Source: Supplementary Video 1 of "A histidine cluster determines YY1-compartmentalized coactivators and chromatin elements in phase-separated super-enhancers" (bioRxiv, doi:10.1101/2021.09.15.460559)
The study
The authors study the transcription factor YY1, which regulates contacts between enhancers and promoters. They ask whether the protein can form condensates, using purified proteins in vitro and cultured cells.

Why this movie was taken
It is part of the basic in vitro description of the protein. There are no cells in the field. Recombinant YY1 fused to EGFP (green), made in E. coli and purified, was mixed with salt and a crowding agent (by the paper's standard conditions, 10 µM protein, 125 mM NaCl and 10% PEG-8000; not restated for this movie). In the standard assay a 5 µl drop is placed on a slide under a coverslip and imaged with a ×60 objective on a DeltaVision Elite microscope. Green shows where the EGFP-YY1 protein is. Single panel. The white arrowhead is drawn on the image and marks a place to watch. Scale bar 25 µm. No clock is printed, and the frame interval and total duration are not stated.

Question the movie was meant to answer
How do the green EGFP-YY1 bodies behave over time, in particular those near the arrowhead?

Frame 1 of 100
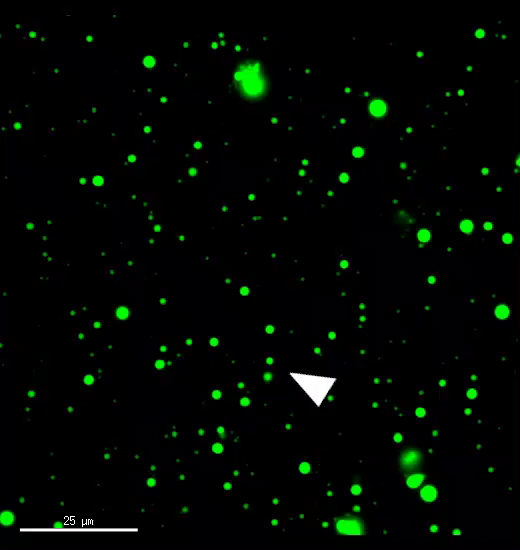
EGFP-YY1 has already separated from solution into a protein-rich dense phase, scattered as droplets through a dilute phase that looks nearly black at this display setting. YY1 binds DNA through four C-terminal zinc fingers, while its N-terminal half is largely disordered and carries acidic stretches and a histidine run. Disordered regions like this often make the weak, multivalent contacts that hold condensates together, and PEG favours those contacts by crowding the protein. With no cells and no added DNA or partner protein described, assembly here probably needs only YY1, salt and crowder, although one frame cannot exclude a contribution from EGFP.

Most bodies are round, from under 1 µm to about 4 µm across, as expected if surface tension shapes a liquid; a gel that set after rounding up would look the same. The mixed sizes fit nucleation followed by growth or earlier fusion. A lumpy cluster near the top and an elongated body at lower right may be droplets touching, merging or sticking without relaxing, and blurred bodies probably lie outside the focal plane.

The movie tests fluidity: liquid droplets that meet should coalesce and round up, whereas solid aggregates should stay stuck. Just beyond the arrowhead tip, two neighbouring droplets are still separate.

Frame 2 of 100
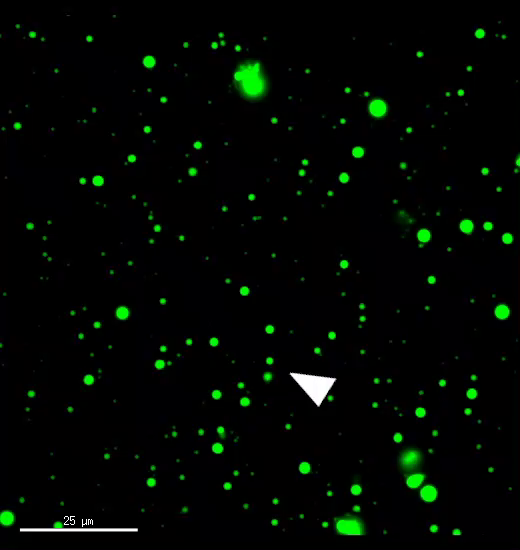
The EGFP-YY1 system has not advanced here: this frame almost certainly repeats the first image. All droplets that could be followed, including the smallest, which Brownian motion should jostle most, sit exactly where they were, and what little differs looks like compression noise. The stillness therefore says nothing about whether droplets are free or held by the glass.

The two droplets beside the arrowhead tip remain separate, with about 2 µm of dilute phase between their edges. Nothing has fused, grown or dissolved. The elongated body and the lumpy cluster keep their shapes, but with no time shown to have passed this is not evidence for a gel; a liquid of that size would need time to round up.

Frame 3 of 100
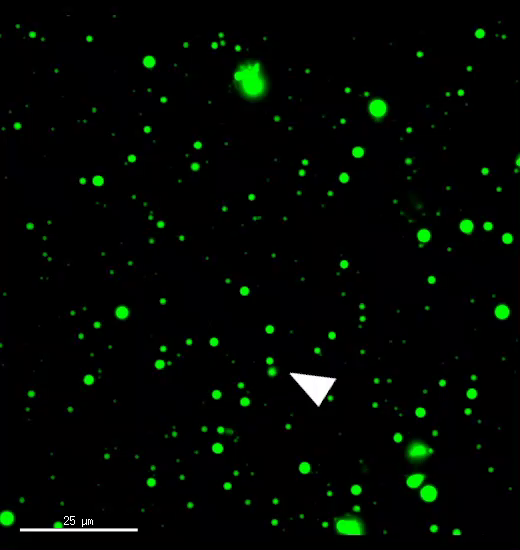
EGFP-YY1 droplets now separate into two populations: most stay fixed, while a minority drift together, about ten of the roughly 270 that can be followed. The lower droplet by the arrowhead tip has moved about 1.3 µm toward its stationary upper neighbour, narrowing their gap to under a micrometre. They have not touched, so the YY1 phase's fluidity is still untested.

Most of the moving droplets shift the same way, up and to the right. Brownian motion would scatter them randomly, so liquid flow under the coverslip is probably carrying suspended droplets past others resting on or adhering to the glass. The large out-of-focus body above the elongated droplet moves furthest, over 2 µm, as expected if it floats farther from the surface, where flow is faster. The approach therefore need not involve attraction between droplets: flow can bring floating droplets to anchored ones. The elongated body keeps its shape.

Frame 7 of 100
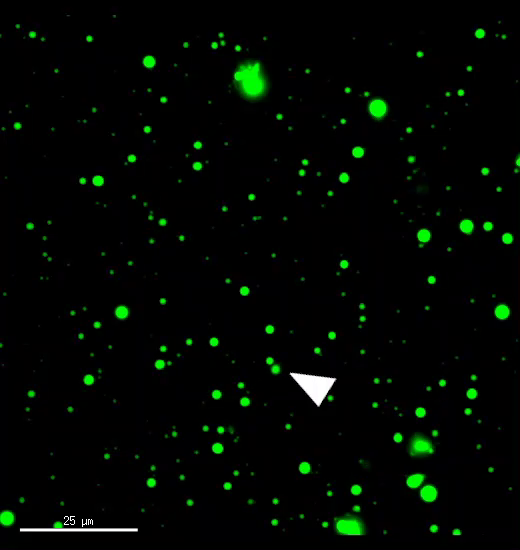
The floating EGFP-YY1 droplets keep drifting together, and the lower droplet by the arrowhead is now moving around its anchored neighbour rather than straight into it. It has travelled about 0.9 µm up and to the right, but the distance between the two centres has shortened only from about 2.4 to 2.2 µm and they remain distinct bodies. Its path matches that of other mobile droplets, which moved about 0.5 to 0.7 µm in much the same direction, so flow still explains it without any attraction. Closeness alone evidently does not make them fuse: their surfaces must meet and the thin film of dilute phase between them must drain.

The blurred body above the elongated droplet moved about 1 µm, still among the fastest, supporting its position farther from the glass. All these steps are shorter than in the previous interval although more images have passed, so the flow is already weakening.

The elongated body has not rounded, and YY1's fluidity remains untested.

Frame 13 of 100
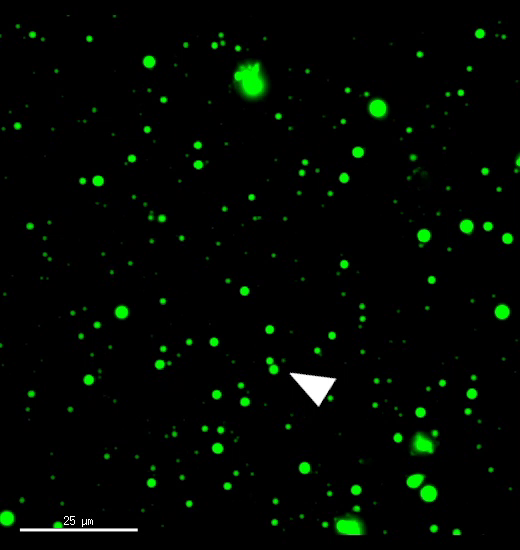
The lower EGFP-YY1 droplet by the arrowhead has stopped drifting past its anchored neighbour and now lingers beside it. It backed off slightly, then swung in again to about 2.0 µm between centres. The two outlines nearly touch but stay separate, so fusion has not begun. Its rim has also sharpened, so it is probably settling into the focal plane of its neighbour, which would let their surfaces meet. Earlier, some of the gap between them may have been in depth, hidden from this view.

The shared drift has weakened rather than vanished. Most loose droplets still step upward, but only about 0.3 to 0.9 µm over a longer interval, and a few now go other ways. As flow slackens, Brownian motion probably takes over more of the task of bringing droplets together; a weak attraction within this pair cannot be excluded.

The blurred body above the elongated droplet has come into clearer view and looks angular. It may be a clump of droplets or an aggregate, so not all the YY1 here need be freely flowing liquid. The elongated body remains unrounded.

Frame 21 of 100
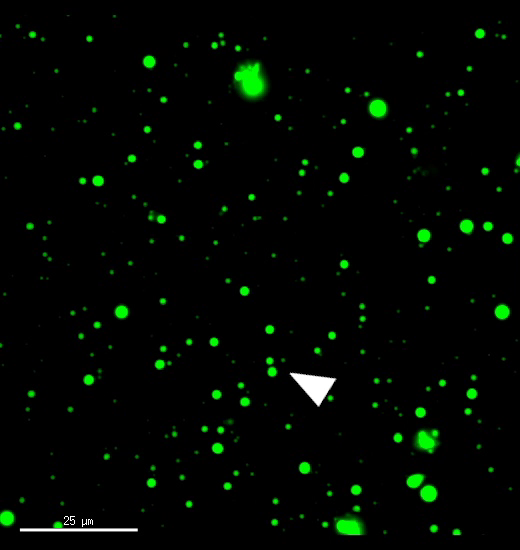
The lower EGFP-YY1 droplet by the arrowhead has come close to its anchored neighbour and pulled away again without fusing. It slid around the neighbour's underside, then backed off, widening the distance between centres from about 2.0 to 2.4 µm and restoring a dark gap of about half a micrometre. Probably their surfaces never met. Separating this easily argues against strong stickiness and weakens the idea of attraction, but it does not test whether their interiors are liquid.

Flow is also delivering droplets that then stay put. Two droplets in the upper and left parts of the field, which earlier drifted by a micrometre or more, have now stopped moving, one of them close beside an anchored droplet that it has not joined. They have probably caught on the glass, which would explain how most of the field became fixed. Others remain loose: one near the upper right moved about 1.4 µm.

The angular body above the elongated droplet crept another 0.8 µm or so, now shows several rounded lobes, and reaches a stationary droplet beside it. It looks more like clustered droplets than one solid mass, although an aggregate core remains possible.

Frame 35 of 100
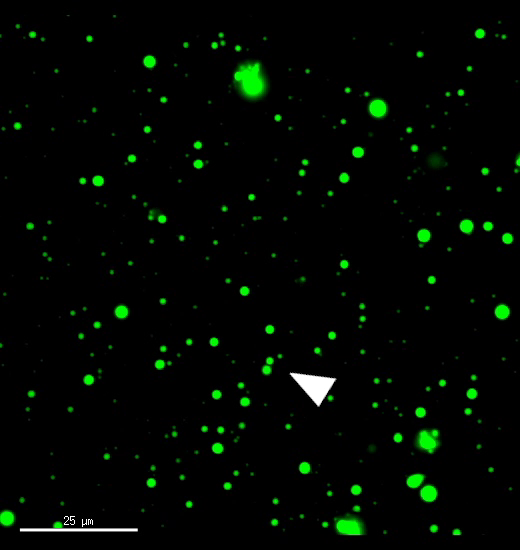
The lower EGFP-YY1 droplet by the arrowhead keeps circling its anchored neighbour without fusing. It passed from the neighbour's lower right, beneath it, to its lower left, travelling about 1.2 µm, while the distance between centres fluctuated and ended near 2.0 µm. A gap of roughly a quarter of a micrometre still separates their outlines. The moving droplet's rim blurs and sharpens again on the way, so it is probably bobbing in depth beside a neighbour held at one level. Slow Brownian motion near the glass could keep it there; a weak attraction could too.

Other loose YY1 droplets also move in three dimensions: a blurred body left of and below the pair drifted about 2.6 µm and sharpened into a small round droplet, while a fainter, larger body came into view at upper right.

The lobed clump has stopped moving altogether against its stationary neighbour, probably lodged there or on the glass, and neither has merged with the other. The elongated body has not rounded. Slow relaxation or local gelling remains possible there, since elapsed time is unknown.

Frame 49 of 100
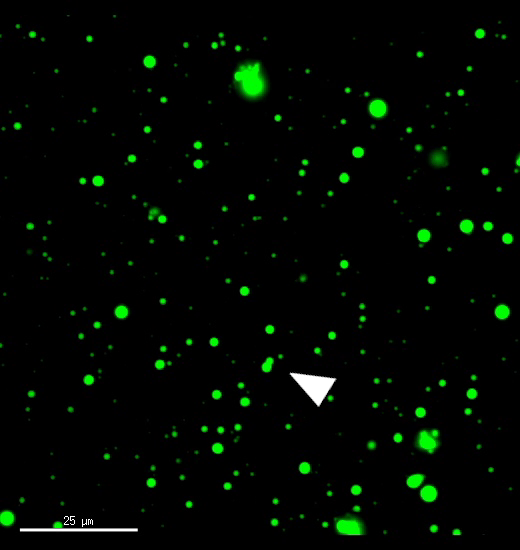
The two EGFP-YY1 droplets by the arrowhead have made contact and appear to have begun to coalesce. The mobile droplet was still separate at frame 41, then closed in from its anchored neighbour's lower left; by frame 43 a continuous waist of dense phase about 1.3 µm wide joined them. Their centres went from about 2.0 to 1.4 µm apart over the interval, less than their combined radii. Its rim sharpened as it joined, so coming level with its neighbour was probably what let the surfaces meet. The dilute film between them has probably drained, letting surface tension widen the bridge, which reached about 1.45 µm by frame 49, and pull protein from both droplets into one body. This is the first evidence here for fluidity, but it is provisional: one droplet sliding partly over the other would look similar, and solid particles could stick in this shape. Rounding into a single sphere would settle it.

Other floating YY1 bodies come into focus: the blurred one at upper right brightened, and another near the lobed clump sharpened. The elongated body remains unrounded, so relaxation there is slow or blocked.

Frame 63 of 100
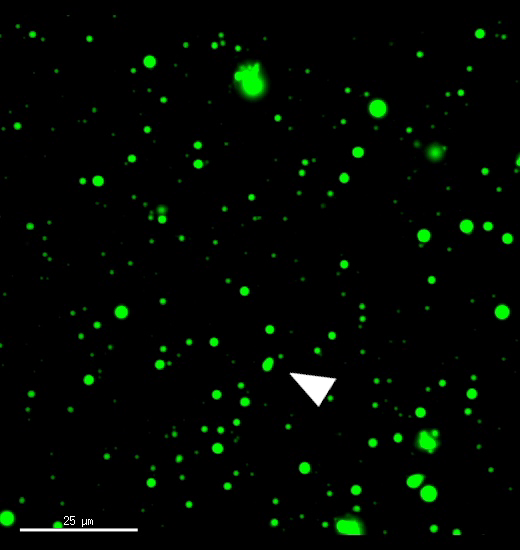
The two EGFP-YY1 droplets by the arrowhead are coalescing: the waist between them has filled in step by step from about 1.45 to 2.0 µm, leaving one smooth ovoid about 3.1 µm long and 2 µm wide, shorter than the earlier dumbbell. Surface tension is probably drawing dense phase into the high-curvature neck, which requires protein inside both droplets to flow. This supports the fusion reading. Stuck solids would have kept their notch, and a droplet sliding over another should still show two arcs. The body is not yet round, so viscosity, or drag from the anchored half on the glass, is probably slowing relaxation.

The elongated body, about 3.8 by 2.8 µm, has not relaxed over the whole movie so far. In other condensates fusion time grows in proportion to droplet radius [PMC8514506]; this body is only about a third larger across, so size alone should not freeze it. Pinning to the glass or local gelling is more likely.

The blurred body at upper right keeps coming into focus while a small droplet beside it has dimmed, so YY1 droplets probably wander vertically in both directions rather than only sink.

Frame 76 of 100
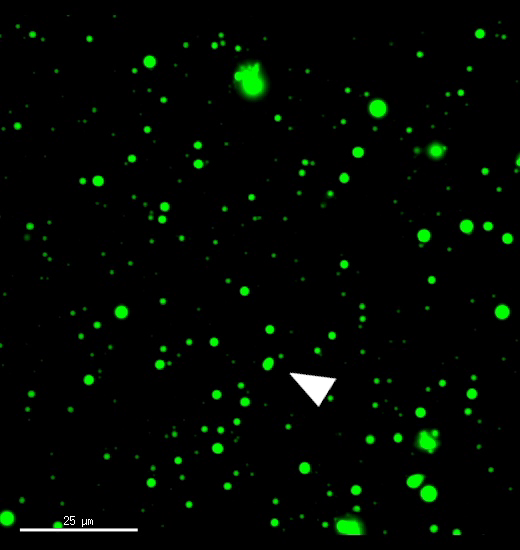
The fused EGFP-YY1 body beside the arrowhead is still relaxing toward a sphere, but slowly. It has become a plumper egg, about 2.8 µm long by 2.1 µm wide, shorter and broader than before and with no notch left. Dense phase probably flows from the tips toward the middle while the projected area stays constant, as expected if surface area falls at fixed volume, which strengthens the case for a liquid interior. Slowing is expected: as curvature evens out, surface tension has less to pull on. Contact with the glass could slow it further or leave it slightly oval.

At upper left, a blurred body above an anchored droplet sharpened into a round droplet of about 2 µm. While the two lay side by side in focus their centres were about 2.2 to 2.3 µm apart, with less than half a micrometre between their edges, yet it then moved off to about 2.7 µm. As with the arrowhead pair earlier, arriving close by does not guarantee fusion. The blurred body at upper right is also gaining a brighter, clearer core.

The elongated body is unchanged even as the arrowhead pair rounds, so pinning or local gelling remains the likelier explanation there.

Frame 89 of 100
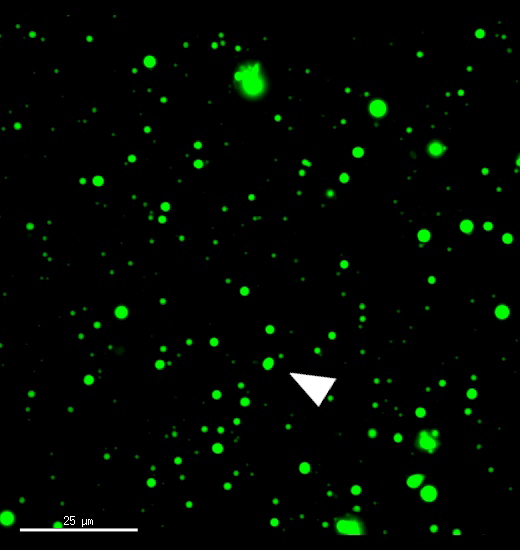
A second pair of EGFP-YY1 droplets, right of and below the lobed cluster near the top, has begun to merge. The smaller droplet, about 1 µm across, closed from about 1.6 µm between centres; a dip still separated the two at frame 81 and had gone by frame 83. Since then their joint body has shortened and its outline has grown less elongated, from about 2.0 to 1.7 times as long as wide. Brownian motion probably brought them together. At this size, overlap or sticking could look much the same, so further rounding must confirm fusion. If viscosity alone sets the pace, these smaller droplets should relax faster than the arrowhead pair.

That fused body has become only slightly rounder, as expected for the slow end of relaxation, though contact with the glass could also hold it oval.

Loose droplets still wander: one left of the lobed clump moved about 1.4 µm. The blurred body at upper right keeps sharpening while its small neighbour has almost vanished, more likely by drifting out of focus than by dissolving. The larger elongated body remains unrounded, so fluid behaviour is not shown by every YY1 body.

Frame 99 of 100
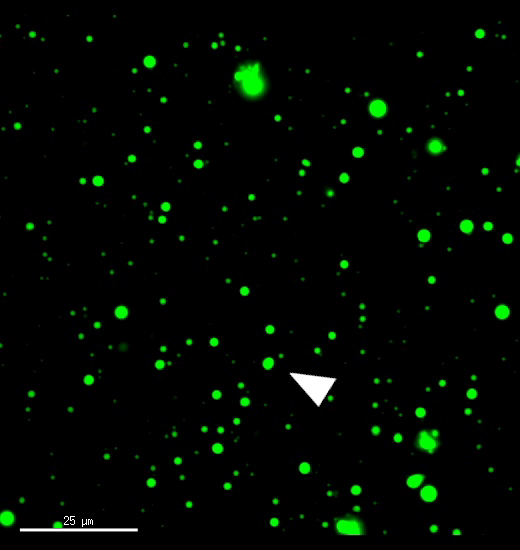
The second EGFP-YY1 pair, below and right of the lobed cluster near the top, is now coalescing. Its two-lobed outline has filled in over this interval, leaving one shorter oval about 1.5 times as long as wide. Surface tension is probably pulling dense phase into the neck, as in the arrowhead pair, so liquid-like fusion is not unique to that site. Sixteen frames after joining, this body has gone from an aspect ratio of about 2.0 to 1.5, against 2.0 to 1.6 for the larger arrowhead pair over the same span. That fits smaller droplets relaxing somewhat faster, but only tentatively: the body is near the resolution limit, where blur rounds its outline, and a small tilt of two stuck droplets could look similar.

The arrowhead body has nearly levelled off at about 2.7 by 2.2 µm and remains oval, consistent with slow late relaxation or contact with the glass.

Loose droplets still wander in depth as well as sideways: one under the large upper-right droplet moved about 1.8 µm and sharpened, while another near the upper-right edge disappeared, probably by leaving focus. The elongated body and lobed clump are unchanged. YY1 dense phase can therefore fuse and relax, but some bodies are probably pinned, clustered or partly gelled.

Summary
Purified EGFP-YY1 has separated into dense droplets within a dilute phase, probably through weak multivalent contacts that PEG strengthens. The movie has no clock, so times are frame numbers; each image appears twice, leaving about 50 distinct time points. Droplets were already present in frame 1. Over 90% stayed in place, probably resting on or adhering to the glass, while a minority drifted together early on (frames 3–7), as liquid flow would carry them. The drift weakened from about frame 7. Some drifting droplets, and the lobed clump, came to rest by frames 13–25 and stayed fixed; others wandered individually, as Brownian motion predicts, some in and out of focus.

By the arrowhead, a mobile droplet approached an anchored one by frame 7 and circled it without fusing through frame 41. The two joined by frame 43, formed a smooth ovoid by frame 63 and grew plumper by frame 76, but were nearly level and still oval (about 2.7 by 2.2 µm) at frame 99. Surface tension probably drove this rounding against viscosity and drag from the glass. A second, smaller pair joined by frame 83 and became a shorter oval by frame 99. The elongated body and lumpy clusters did not round.

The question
The movie answers partly. The arrowhead droplets met, coalesced and relaxed toward a sphere: separate through frame 41, joined at 43, ovoid at 63, rounder at 76 and 99. Progressive loss of the neck argues for a liquid-like interior and against simple sticking of solids. The second pair (frames 83–99) agrees, but is near the resolution limit. An independent study also saw EGFP-YY1 droplets fuse and recover from bleaching in PEG and salt [PMC9691727].

Most bodies never met a partner. Some small droplets appeared to abut a larger one for the whole movie without merging, and the elongated body stayed unrounded, so fluidity is not shown for all. Rounding was incomplete, and without a time scale the relaxation rate cannot be calculated. The movie does not test molecular exchange, the contribution of EGFP or PEG, or behaviour in cells.

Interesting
First, the arrowhead droplets lingered for some 17 distinct images before fusing, then joined within one image step of their outlines meeting. A visible gap of about 0.2–0.6 µm remained until then, so the wait was probably for contact, set by the glass or a depth offset, more than for film drainage; weak repulsion is also possible. I am confident of the delay, unsure of the cause. Fast z-stacks, salt titration and optical tweezers would separate these.

Second, the elongated body and the lobed clump kept their shapes while the arrowhead pair rounded and then stalled slightly oval. YY1 dense phase may gel locally, or the glass may pin it. A fused pair of EGFP-EP300-IDR3 droplets in the study's companion movie also ended oval, with an aspect ratio near 1.3, which suggests that an incomplete finish is not peculiar to YY1. I am confident of the difference, not of its cause. FRAP on both kinds of body, passivated glass and samples of different ages would test it.

Third, many submicrometre droplets persisted beside large ones, so Ostwald ripening looks slow. Brighter small droplets kept their signal; the faintest ended about a quarter dimmer than early on, but fluctuated almost as much along the way, so bleaching, focus or compression could explain it. Low YY1 solubility, low surface tension or a short recording could keep ripening slow. I am only tentatively confident, because bright droplets are saturated and focus varies. Timed, unsaturated volume measurements over hours, with dilute-phase concentration, would test it.

